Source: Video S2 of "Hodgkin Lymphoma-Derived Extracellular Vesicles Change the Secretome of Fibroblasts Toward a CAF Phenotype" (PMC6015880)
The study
The authors collect extracellular vesicles (EVs, small membrane particles released by cells) from the human Hodgkin lymphoma (HL) cell line KM-H2 and test in culture and in a mouse xenograft whether they affect fibroblasts, including their movement, marker expression and secreted factors.

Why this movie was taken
It is the control condition of a scratch assay, without HL EVs (medium only); a companion movie shows the assay with 100 µg/ml HL EVs. Human primary fibroblasts (HDFn), 1.5 × 10^5 per well of a 24-well plate, form a layer that is scratched to leave a cell-free strip. One field in greyscale transmitted light, with no fluorescent marker. The strip runs vertically, with the cell layer at left and right. Images were taken every 15 min for 24 h; the file has 96 frames. No clock or scale bar is visible; the overlapping diamonds at top left are an overlay, not cells. Scale is not stated.

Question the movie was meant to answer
How do fibroblasts at the scratch edges behave over time without HL EVs, and does the scratch width change?

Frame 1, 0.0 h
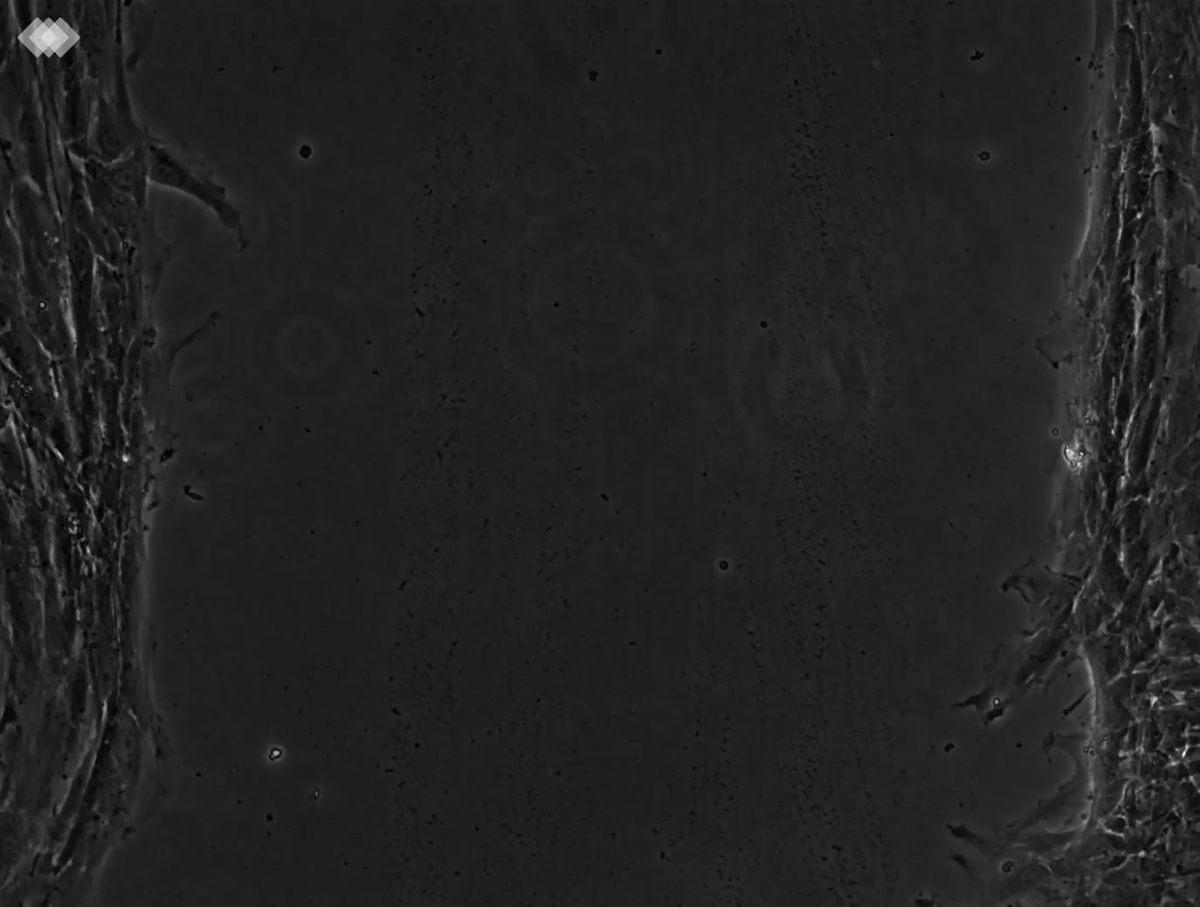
Human dermal-type fibroblasts form two dense sheets facing a strip from which scratching has removed the cells, so the edge cells have lost their neighbours on one side. In fibroblasts generally, this loss of contact inhibition, together with signals from damaged cells, lets Rac- and Arp2/3-driven actin assembly push out lamellipodia toward free space. Integrin adhesions grip the substrate, and myosin contraction pulls the cell body forward and releases the rear. Unlike epithelia, fibroblasts hold their neighbours loosely and often leave the edge as single cells. With medium alone, the movie probes how much of this the cells do without HL EVs, giving the baseline for the companion movie. Division could also add cells over 24 h.

At the start, the gap is essentially cell-free and takes up about three-quarters of the field's width. The fibroblasts on the left lie elongated and mostly parallel to the cut, while those low on the right are more crisscrossed. Most of both margins is fairly straight, but one broad, tapering cell and a thin process reach out from the left, and several ragged extensions from the lower right. One frame cannot tell whether these are early protrusions or cells partly torn loose by the scratch; whether they advance or retract will help decide.

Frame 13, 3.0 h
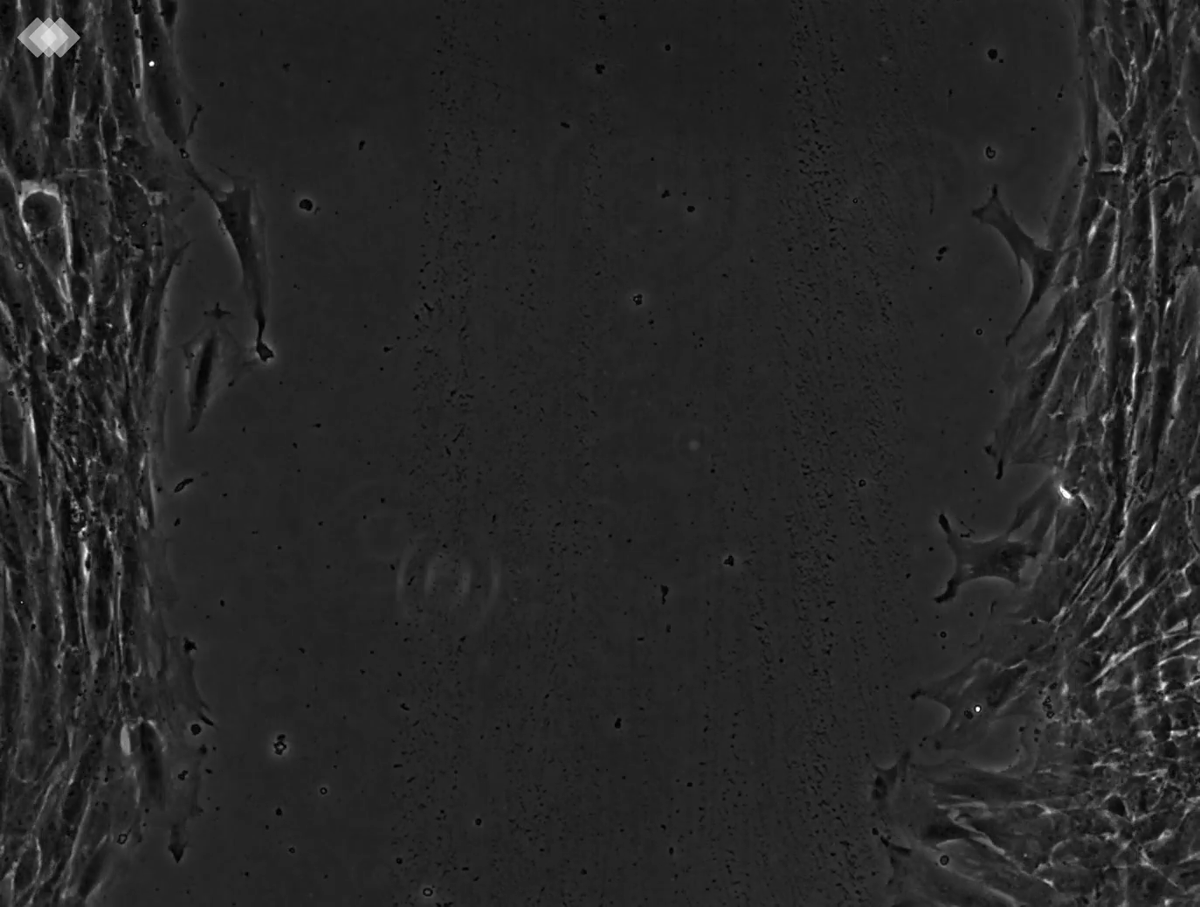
Within 3 h, fibroblasts in medium alone have begun to move into the gap, mostly as individuals or loose groups. This settles the earlier doubt: at least some of the first extensions were live protrusions, because they advance and bring cell bodies with them. The tapering cell on the left splits its front into two competing tips by 1–1.5 h, then keeps the lower one and swings nearly parallel to the cut, still tethered to the sheet by its tail. Probably Rac activity and adhesion settled at one tip, and the bare gap gives little directional guidance. Below it, the thin process proves to be part of a cell that spreads and pulls largely free of the margin.

Multipolar cells emerge along the right, where the crisscrossed lower margin advances furthest. The gap narrows modestly and unevenly; its centre stays empty.

Cells in the left sheet are also dividing. One at the edge rounds at 1.3 h, shows a central plate at 1.5 h and is a bright doublet by 1.8 h; another, deeper in, has a pinched waist by 2.8 h. So soon after the scratch, these cells had probably entered their cycle before it.

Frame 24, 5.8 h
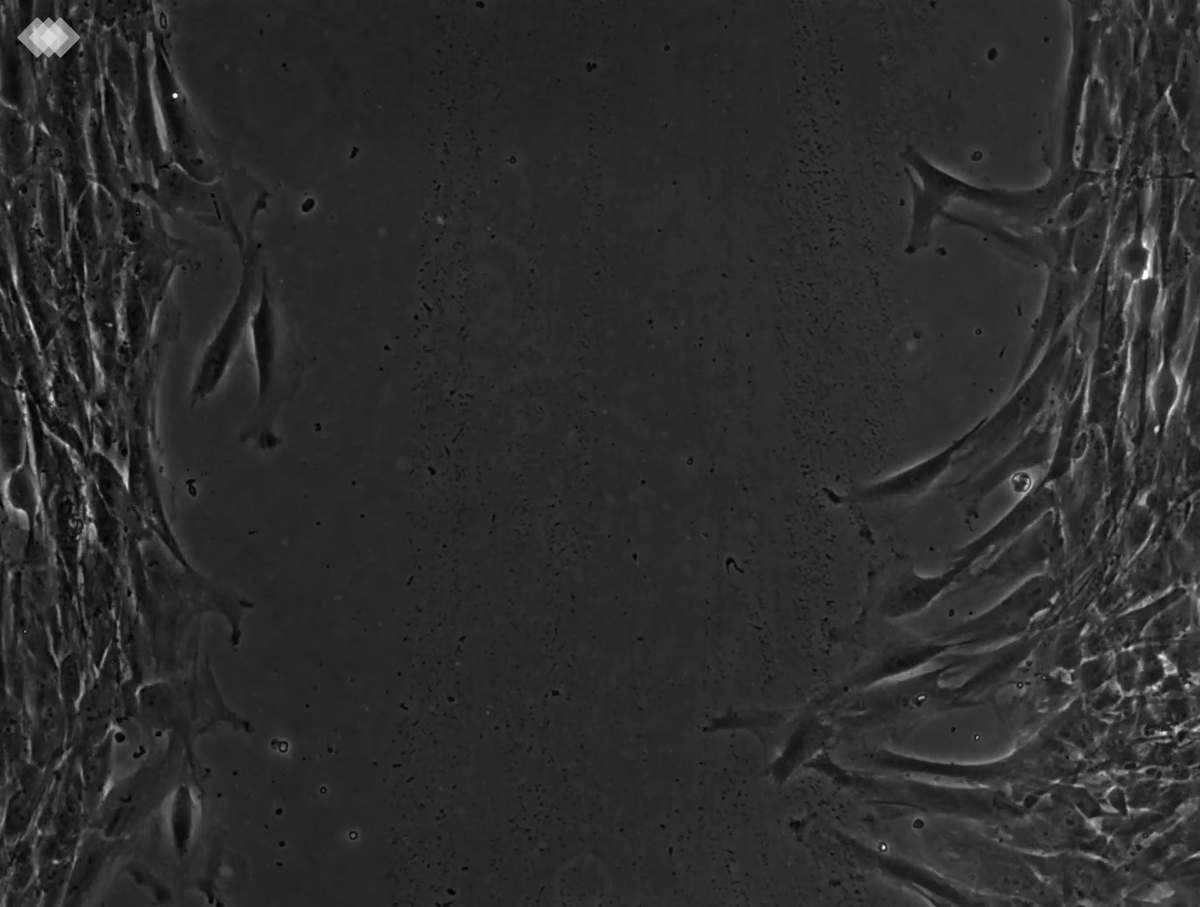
The fibroblasts are now closing the gap lopsidedly. Along the lower right margin, cells that were short and multipolar have stretched into spindles pointing into free space, their rears still in the sheet. Their foremost tip advances in nearly every frame, so the gap there is roughly half its starting width, while the upper gap has narrowed much less. Dark, ruffled tips fit Rac-driven protrusion, with rear tension probably stabilising one front per cell. One multipolar cell touches the cell above at about 4.5 h, loses that link by about 5.3 h, and elongates into the gap, which suggests contact inhibition of locomotion.

On the left, most edge cells send out only short protrusions. The tapering cell has moved along the cut, drawing out its tail, and now lies beside the cell below, so motility there yields little closure. Prior alignment parallel to the cut may explain the difference, though local density or matrix could too. Divisions continue inside both sheets: a left-sheet cell rounds at 3.5 h and is two by 3.8 h, and two right-sheet cells round at 5.6 h and look paired by 5.8 h. None is seen in the gap, so its narrowing so far comes from crawling.

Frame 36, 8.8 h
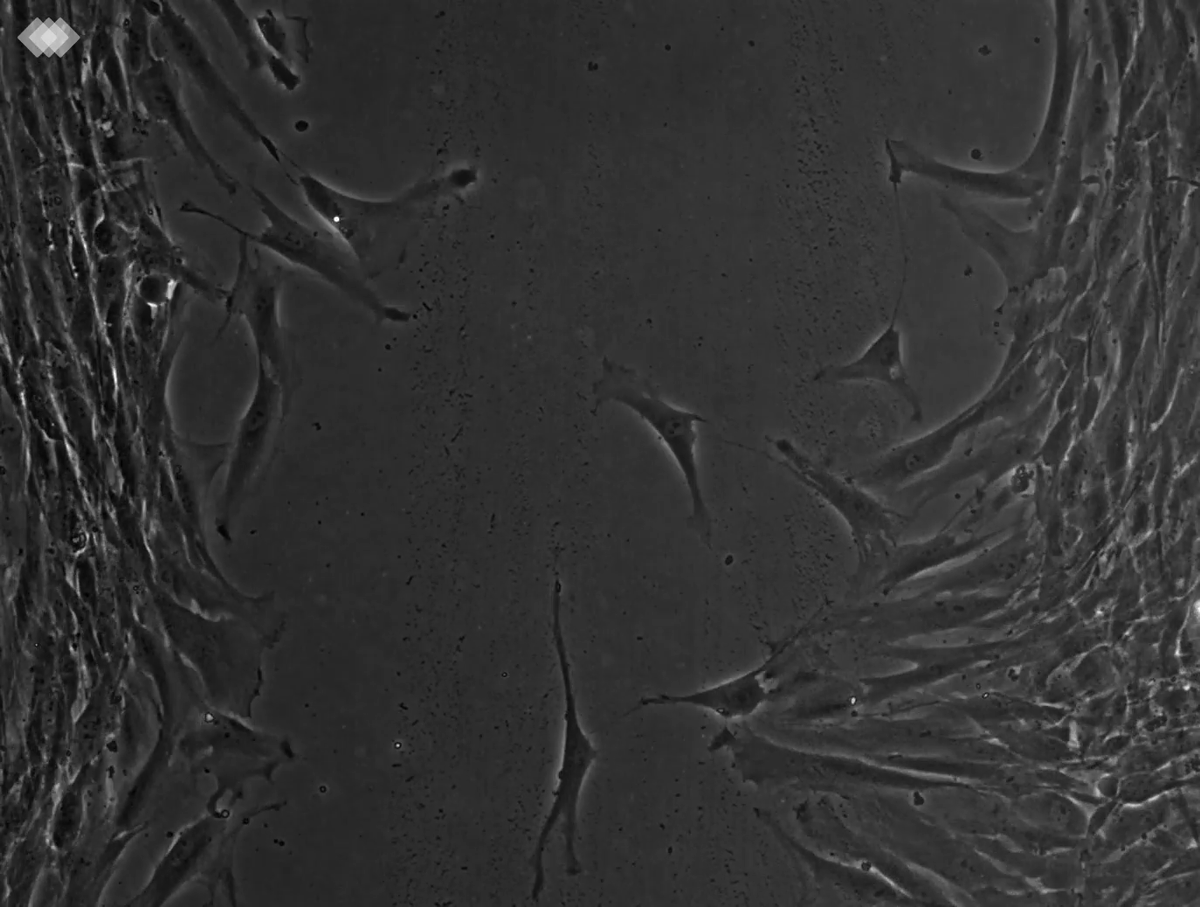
The fibroblasts are shifting from tethered extension to breakaway single-cell migration. The lower right leader compresses and draws out a thin tail by 6.8 h, then frees itself by 7.3 h, covering about a tenth of the field's width in an hour. It then stretches parallel to the cut and almost stalls; probably rear release let it surge, but opposing fronts now pull against each other. A neighbour moves up behind it. Another cell slips its tail from the right margin and heads toward mid-gap.

Higher up, one arm of the forked extension proves to be a separate cell. It pulls away by 7.8 h, becomes three-pointed and leaves a fine strand, probably a retraction fibre where old adhesions held.

Upper left cells now stream obliquely inward, so alignment with the cut delays entry rather than preventing it. Scattered cells occupy mid-gap, but the sheets lag behind, so closure remains patchy. Behind the edges, division goes on: a right-sheet cell at 6.1 h and a left-sheet cell at 7.1 h each contain two separated bars, consistent with anaphase. None of the breakaway cells has visibly divided.

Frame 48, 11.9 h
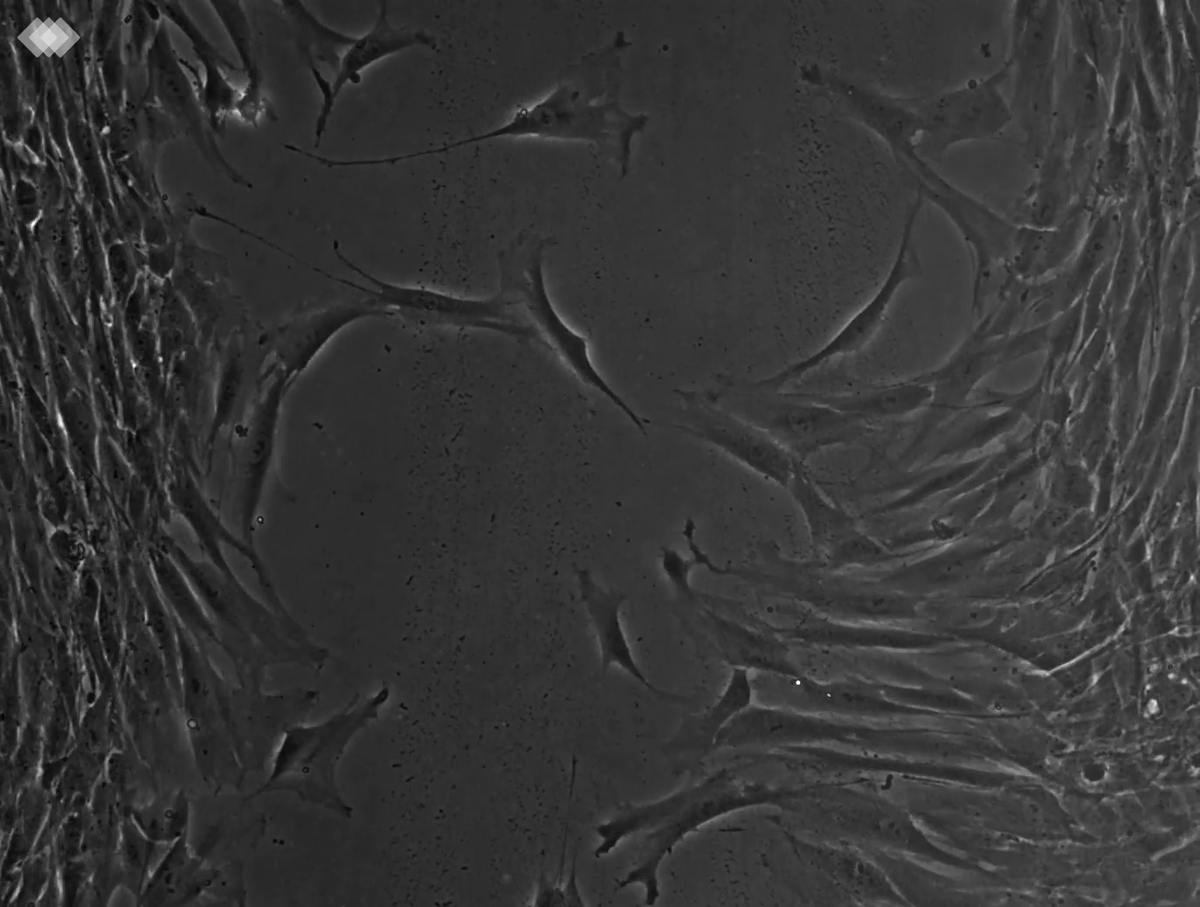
Proliferation now adds cells inside the gap as well as in the sheets. At the lower right front, the leading cell retracts its long process, rounds at 9.1 h and is a bright doublet by 9.3 h. Two daughters are respreading by 9.8 h; one moves into the gap, trailing a thin tail toward the other, which stays at the margin. A left-sheet cell pairs by 9.6 h, and a cell entering at the upper left rounds at 11.4 h and is splitting by 11.9 h. Most advance is still crawling: behind the right front, spindles stream inward in parallel.

Higher up, a left-edge cell reaches mid-gap with a broad front and long tail, so its rear probably releases slowly. Another left-edge cell meets the central cell, which had come from the right, by 11.1–11.4 h, about when the central cell loses contact with its right-hand neighbour. Cells from opposite sides thus form a loose, nearly gap-spanning chain.

The fine strand above the three-pointed cell thickens from 9.3 h, with swellings along it, as the cell stretches back along it, so cytoplasm has probably re-entered it. The lower mid-gap cell crawls along the strip and nearly leaves view, showing that motility need not aid closure.

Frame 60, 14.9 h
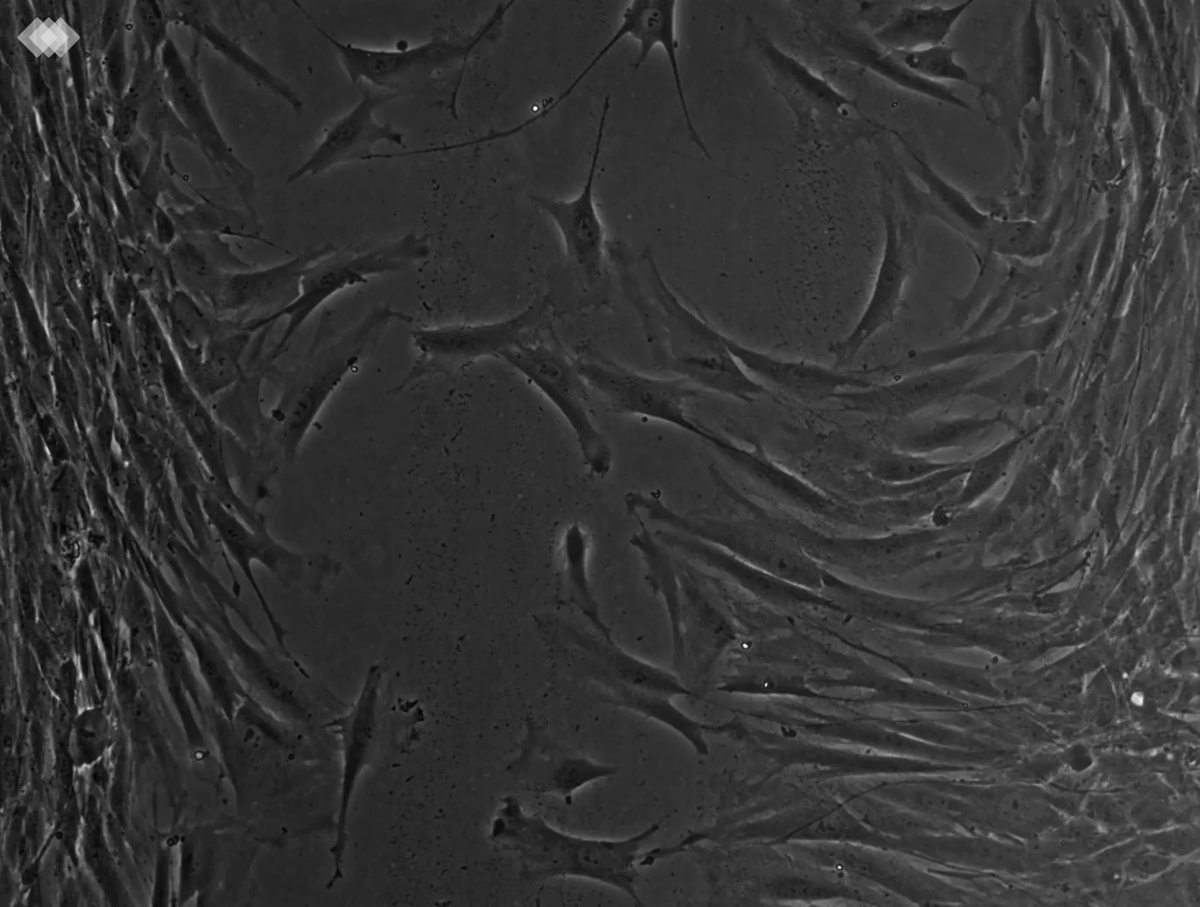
The fibroblasts now bridge the gap, but only briefly: the bridging cell soon crosses from one sheet to the other. After meeting the left-derived cell, the central cell shortens and moves away along the strip by 12.9 h, consistent with contact inhibition of locomotion. The left-derived cell pushes on and meets the advancing right sheet by about 13.4 h. Its rear holds at the left until about 13.9 h, then releases by 14.4 h, leaving a blunt end in mid-gap. Probably contraction overcame its old rear adhesions while the front stayed anchored. A lone cell crawls up the strip from below and joins this cluster, so contact does not always repel.

The crescent-shaped cell at upper right loses its tether, shortens, then re-extends by 14.4 h, suggesting that tension and adhesion held its stretched shape.

The right front keeps advancing as parallel spindles, while the left sheet mostly slants and gains little. The left sheet still divides: one cell rounds at 12.6 h and is two by 12.9 h, while another rounds at 13.4 h without a clear pair. Open substrate remains between the sheets.

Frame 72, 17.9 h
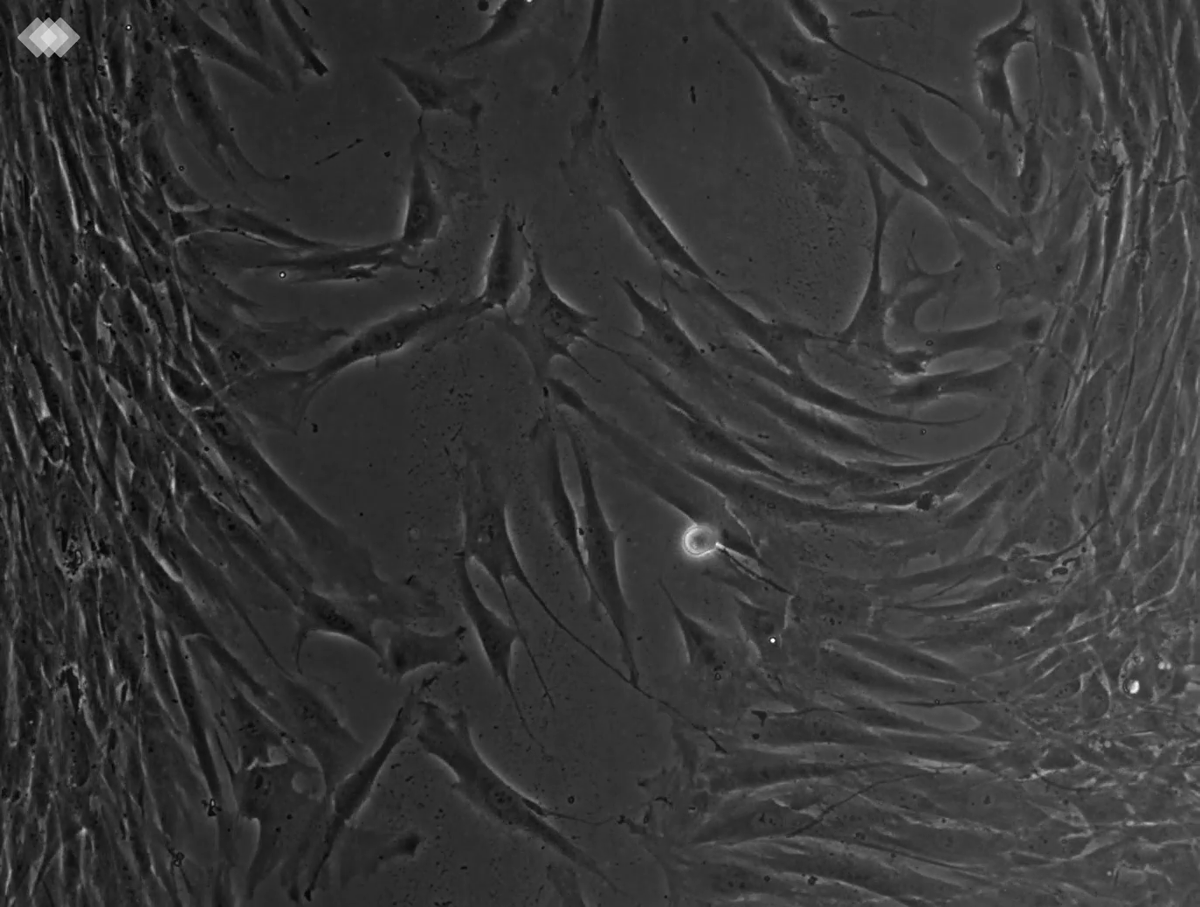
The fibroblasts now link the two sheets at two levels, because cells in the gap join cells advancing from both sides. In mid-gap, a left-edge spindle touches a three-pointed cell by about 16.4 h, and a chain to the right sheet persists through 17.9 h. Lower down, a cell crawling leftward meets the left group by 17.4 h. The lower left sheet, slow earlier, now slants well inward.

Contact also steers cells: one moving down the strip meets a smaller cell by 15.4 h, slides past, and they end as parallel spindles. Adhesion and mutual steering probably favour this alignment over repulsion.

Division contributes in the gap too. A spindle near the lower left shortens by 15.9 h, rounds with its thin tail still attached at 16.2 h, is a doublet at 16.4 h and separates into two cells by 16.7 h. At 17.7 h three cells on the right are round at once; the uppermost looks paired by 17.9 h. The one at the right front is still round at 17.9 h and held by thin fibres, which fits mitosis, but blebbing death is not excluded until daughters appear. Large open pockets remain.

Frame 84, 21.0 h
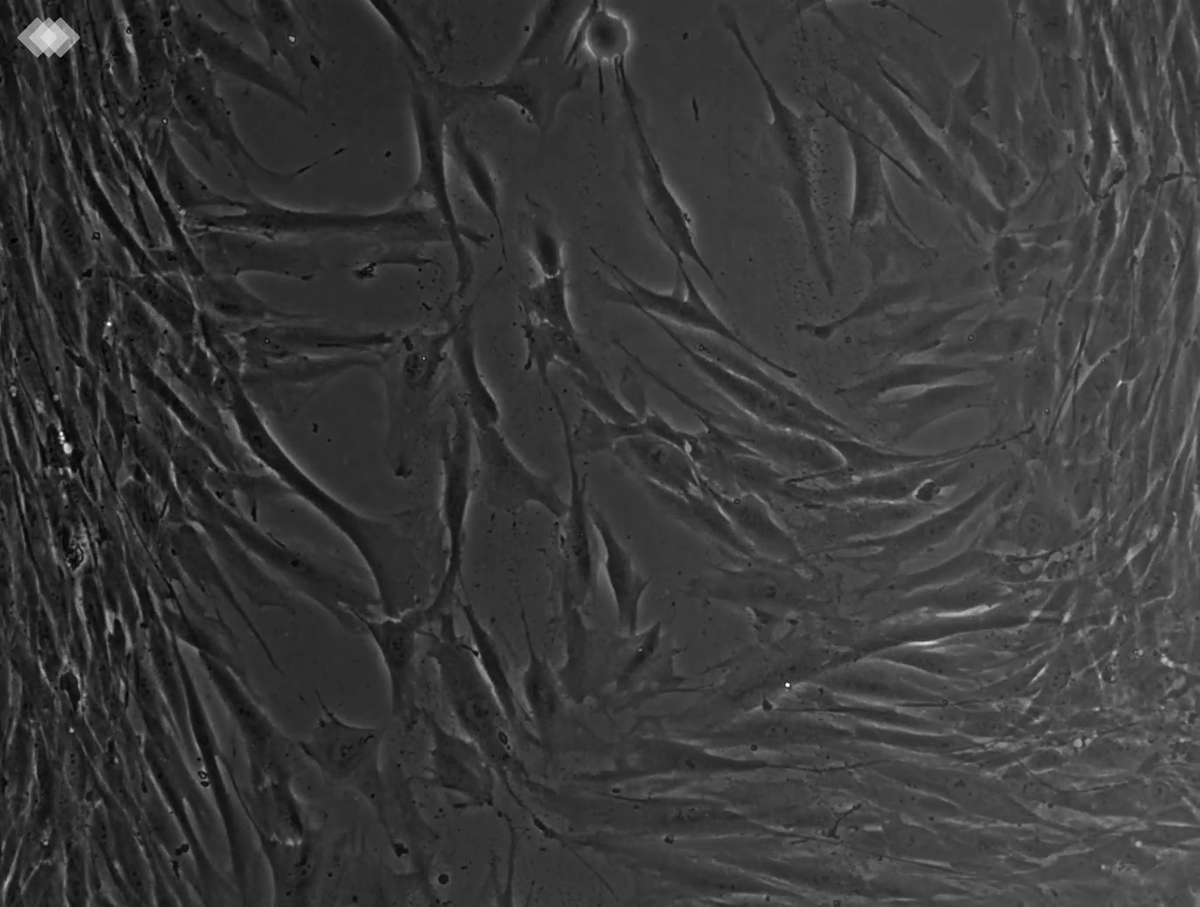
Division now adds fibroblasts to the gap in a cluster, while crawling still does most of the closing. The rounded cell at the right front is a doublet by 18.2 h and respreads as flattening cells, so it was dividing rather than dying. The three-pointed mid-gap cell rounds at 18.2 h and is a joined pair by 18.9 h. A cell below rounds at 18.7 h and is two by 19.2 h, which then separate. Nearer the right sheet, a cell rounds at 19.2 h and its neighbour follows at 19.7 h. Another mid-gap cell, probably the first one's neighbour, rounds at 20.2 h and is paired by 20.7 h. One at the top is rounding now, held by retraction fibres. Crowded left-sheet cells still divide as well, with one splitting at 20.5–20.7 h, so free space is not required. The cluster may reflect room to spread, more cells in the gap, or chance timing.

Meanwhile, parallel spindles from the right meet the left group, largely filling the lower gap. Higher up, left-edge cells join a chain running along the strip. Open pockets persist, some with smooth concave edges, suggesting cells under tension between distant adhesions.

